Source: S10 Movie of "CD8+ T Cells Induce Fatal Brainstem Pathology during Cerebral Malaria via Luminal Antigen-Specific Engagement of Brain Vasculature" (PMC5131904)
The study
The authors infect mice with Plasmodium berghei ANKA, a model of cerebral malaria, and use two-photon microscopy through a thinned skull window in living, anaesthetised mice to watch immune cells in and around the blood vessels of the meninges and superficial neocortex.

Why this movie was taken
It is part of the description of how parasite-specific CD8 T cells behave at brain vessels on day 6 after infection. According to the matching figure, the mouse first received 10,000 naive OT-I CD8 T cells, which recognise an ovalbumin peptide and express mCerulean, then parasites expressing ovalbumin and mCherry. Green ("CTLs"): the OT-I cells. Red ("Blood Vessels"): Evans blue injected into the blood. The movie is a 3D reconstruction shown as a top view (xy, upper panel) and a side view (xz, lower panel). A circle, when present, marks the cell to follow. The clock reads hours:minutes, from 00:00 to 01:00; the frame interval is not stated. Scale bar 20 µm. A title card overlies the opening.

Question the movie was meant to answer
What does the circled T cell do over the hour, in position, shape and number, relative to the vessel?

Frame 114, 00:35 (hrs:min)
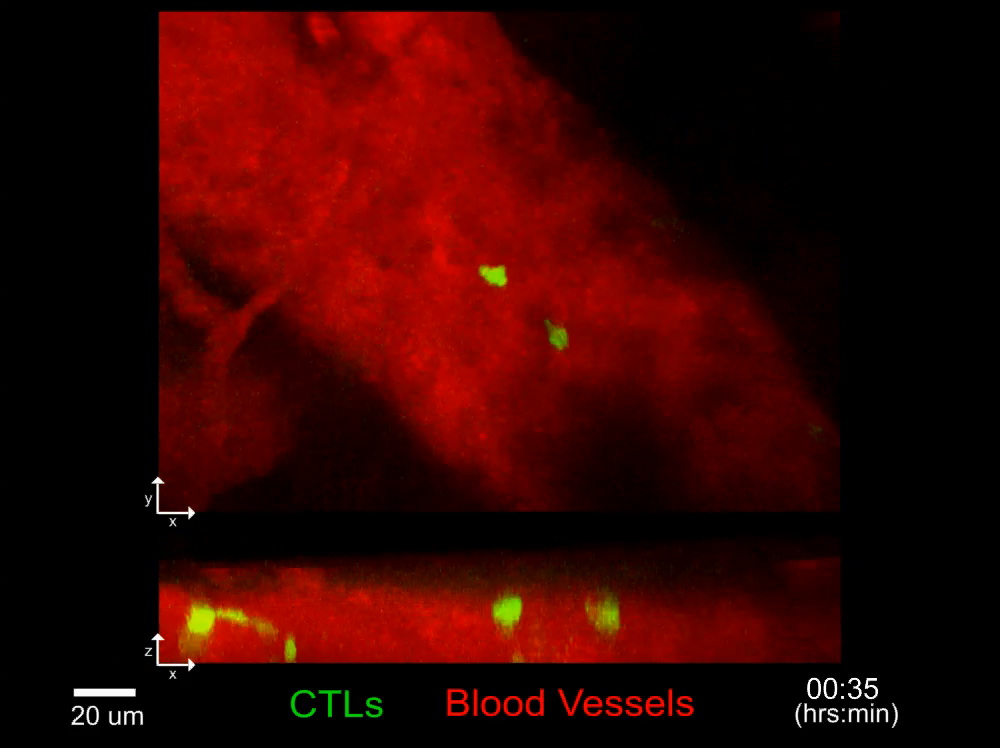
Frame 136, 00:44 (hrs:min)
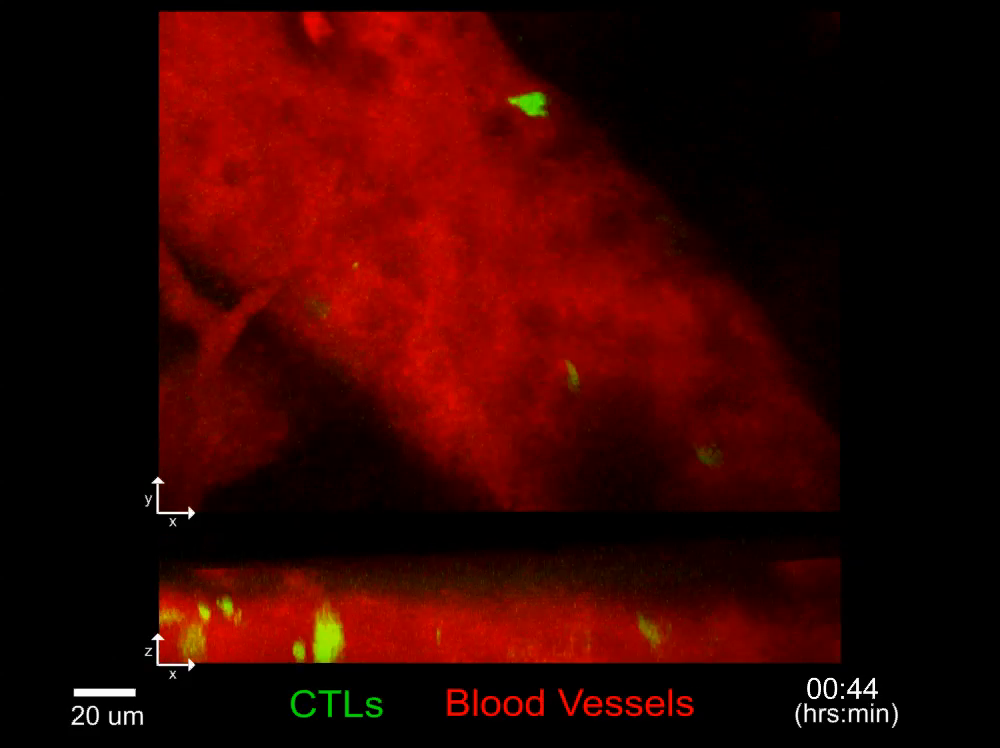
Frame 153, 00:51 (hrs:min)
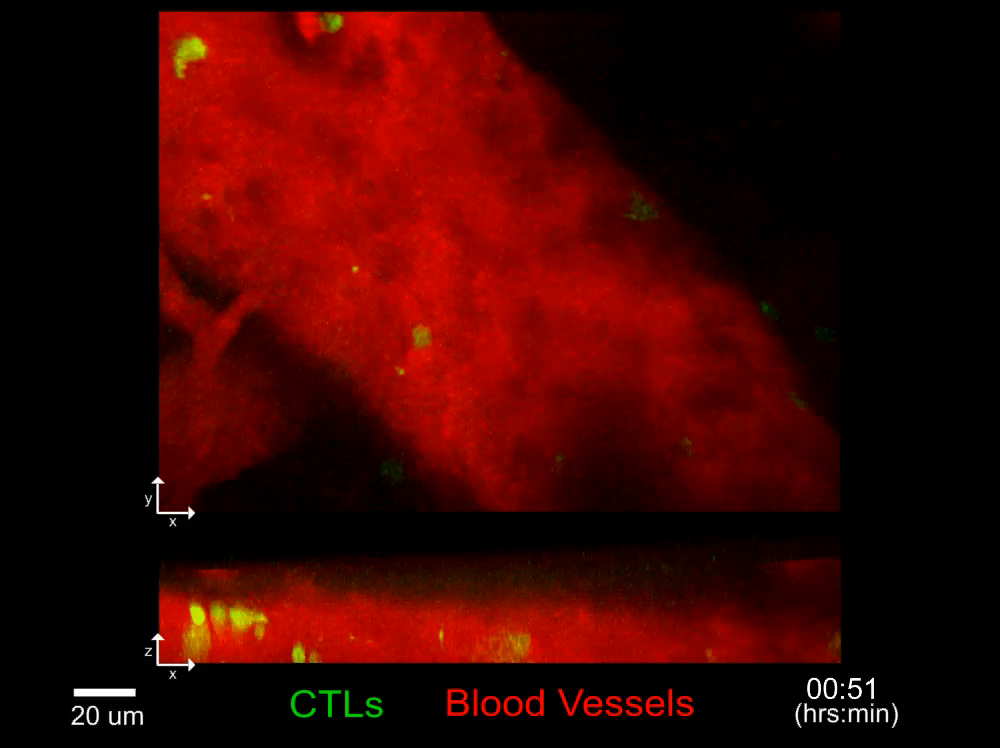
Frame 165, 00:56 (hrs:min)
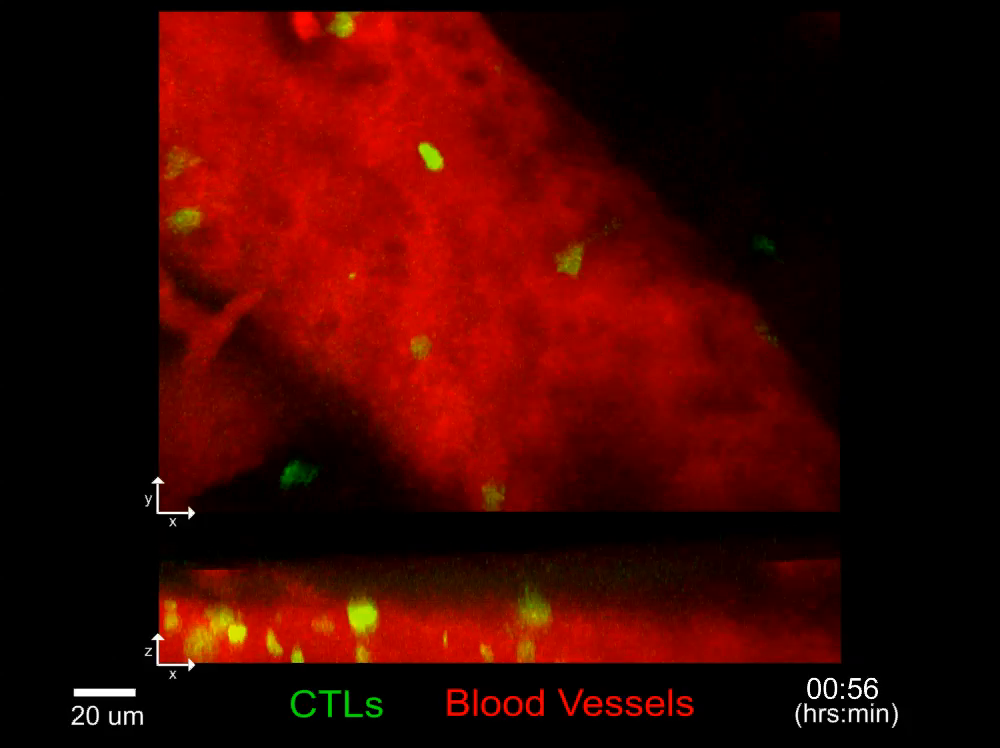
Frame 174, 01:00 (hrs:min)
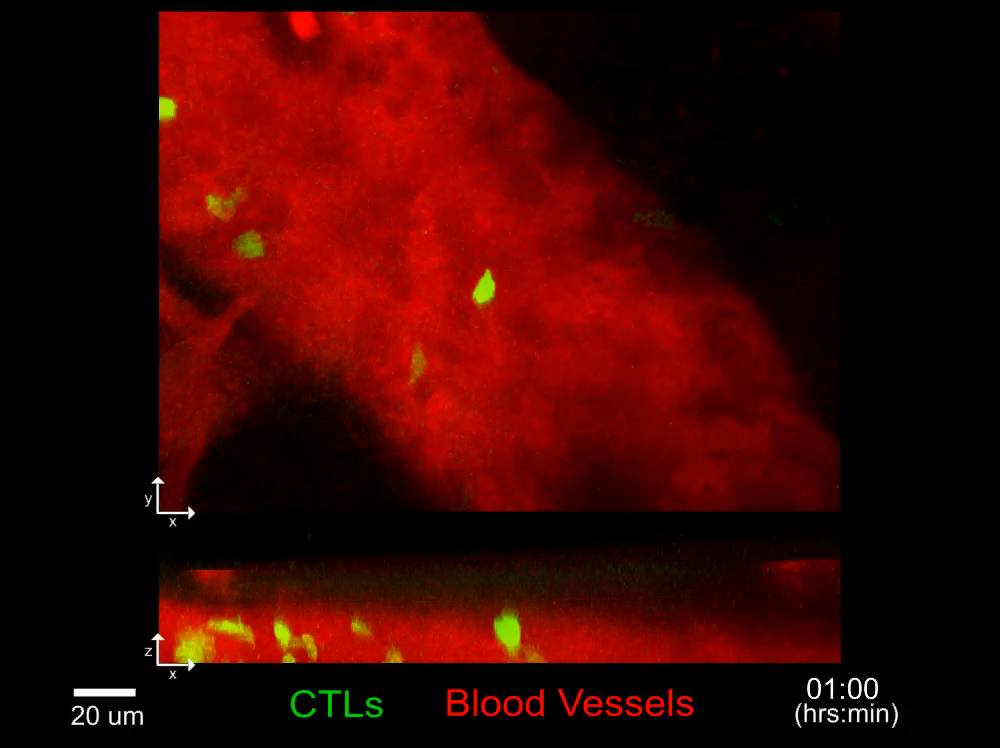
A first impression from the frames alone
Cell-free fluorescent speck stays fixed on the vessel for nearly 20 minutes. Frames: a speck much smaller than a T cell (about 2 µm, near the resolution limit) is absent at 00:35, visible by 00:38, and keeps almost one place until 00:56-00:57, moving only a few micrometres, about as the tissue drifts. It is not seen at 01:00. It appears about when a compact cell is briefly seen roughly 20 µm away at 00:37-00:38. A second speck lies near the arrested cell at 00:51. Knowledge: crawling T cells can leave membrane fragments or uropod remnants on endothelium, and platelets or macrophages can hold cell debris. Inference: the speck may be a T-cell fragment tethered to the wall against flow, which could carry receptor, integrin or cytotoxic material. Dye aggregate, autofluorescence or a cell tip entering the volume also fit. The notes do not explain it.

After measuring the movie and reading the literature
Tiny green speck clings, creeps, then leaves vessel
In a brain vein of one mouse with cerebral malaria, one green speck far smaller than a T cell appears within a minute, stays for 23 one-minute time points while creeping a few micrometres, then jumps and vanishes; it may be a T-cell fragment, but its origin and what holds it were not tested.

What could not be tested comes first. No movie opened lacks labelled T cells, raw spectral channels are unavailable, and dye fills the whole slab. So neither T-cell origin nor attachment to the wall can be shown. This rests on one speck in one mouse.

The speck itself is real. Of 61 distinct time points it is present in 23 in a row, 00:36 to 00:58, and at background before and after; a second, stricter detector finds it in 22 of those 23. It measures 1.3-1.9 µm, close to what the microscope could resolve, so its true size may be smaller. In the lower panel a z-stretched spot switches on and off at the same minutes with matching brightness (r=0.97). That panel is oblique rather than a true xz view, hence the sideways displacement. The spot is isolated in depth, so it is unlikely to be the tip of a cell.

Two parts of the first reading need correcting. The speck does not simply drift with the tissue: it creeps 3.1-6.4 µm relative to all six patches of vessel texture measured, then moves 2.6 µm in its last minute and is gone. Registration close to the speck is weak. And the proposed source cell appears a minute after the speck, whose nearest visible neighbour at arrival was 38 µm away. Shedding was never seen.

Several results speak against a general phenomenon. Among 16 tracks of small isolated dots, only this one lasts more than three time points. A dimmer dot creeps at the vessel edge near the detection limit. The full sequence of arrival, hold and loss occurs in 0 of 5 other movies; S6 has one larger fading dot at a vessel wall, and S9 has fixed dots that could be ordinary tissue fluorescence. The speck also doubles in brightness without explanation.

I favour a particle from a labelled T cell (about 45%), with autofluorescent material on an unlabelled carrier close behind (about 33%). Its slow slip and final jump fit a weakly held object under flow, but that is inference. Cargo and function are speculation.

The passages and figures opened (Figs 3, 7, 8, S5, S6) do not mention it. Vesicles that hold or move slowly on inflamed endothelium have already been filmed, and transferred microparticles arrest in brain vessels in murine cerebral malaria. What remains new is one possible CD8 T-cell example followed over time. Mice without OT-I cells and the raw channels would settle it.

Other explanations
1) Autofluorescent or phagocytosed material in an unlabelled carrier (monocyte, platelet aggregate, macrophage): about 33%. For: slow own motion fits a carrier; fixed dots in S9 and green/orange dots in the ear in S5 show not every green dot need be a T-cell piece; red could be hidden under dye. Against: red rises about 8%, green about twelvefold. 2) Extravascular or endothelial debris coming into focus: about 14%. For: field drifts, dye depth ambiguous, texture registration near the speck weak (0.48-0.75). Against: on and off within one time point; moves relative to texture. 3) Tip of a whole OT-I cell: about 5%. Against: isolated spot in the side view with no body. 4) Evans blue aggregate or mCherry parasite: about 2%; should be red. 5) Detector or compression artefact: <1%; smooth subpixel motion, matched in two renderings.

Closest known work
Nearest: PMC10897202 (opened, passages): intravital imaging of large extracellular vesicles in endotoxaemic mice; neutrophil vesicles adhered to endothelium or moved slowly along it in cremaster vessels, and most were stationary in liver. Same: micrometre particles holding or moving slowly on inflamed vessel walls. Differs: neutrophils, antibody labelled, other organs. What is left as new: a possible T-cell-coloured example in a brain vein in malaria, with a 23-time-point life history, n=1. PMC3961352 (opened, passages): transferred microparticles from mice with cerebral malaria arrest in brain vessels of infected, not healthy, recipients; fixed smears, mainly platelet, endothelial and erythrocyte particles. PMC4102563 (opened, keyword search): two-photon leukocyte imaging in the same disease; particle keywords gave only Methods debris removal. Not opened: PMC10431918 and PMC13694715 (uropod detachment), PMC11473597 (migrasome review), PMC4643016 (perivascular CD8 arrest).

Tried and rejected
Hot pixel or codec artefact (subpixel motion, matched side view). Cell tip (isolated in side view). Parent = compact cell at 00:37 (appears after the speck). 'Fixed, drifting with tissue' (relative creep in 6 of 6 tiles). Bulk gain as cause of brightening: red background rises about 13% and green 5 to 7, but the speck roughly doubles with a step at t47-48; unexplained, perhaps focus. Frequent small-dot shedding: not supported, only 1 of 16 strict tracks exceeds 3 time points. S5 and S7 automatic search was dominated by captions, axis marks and crowded cells. S9 dots before and after blockade were not matched by the median projection, so persistence through integrin blockade is not claimed.

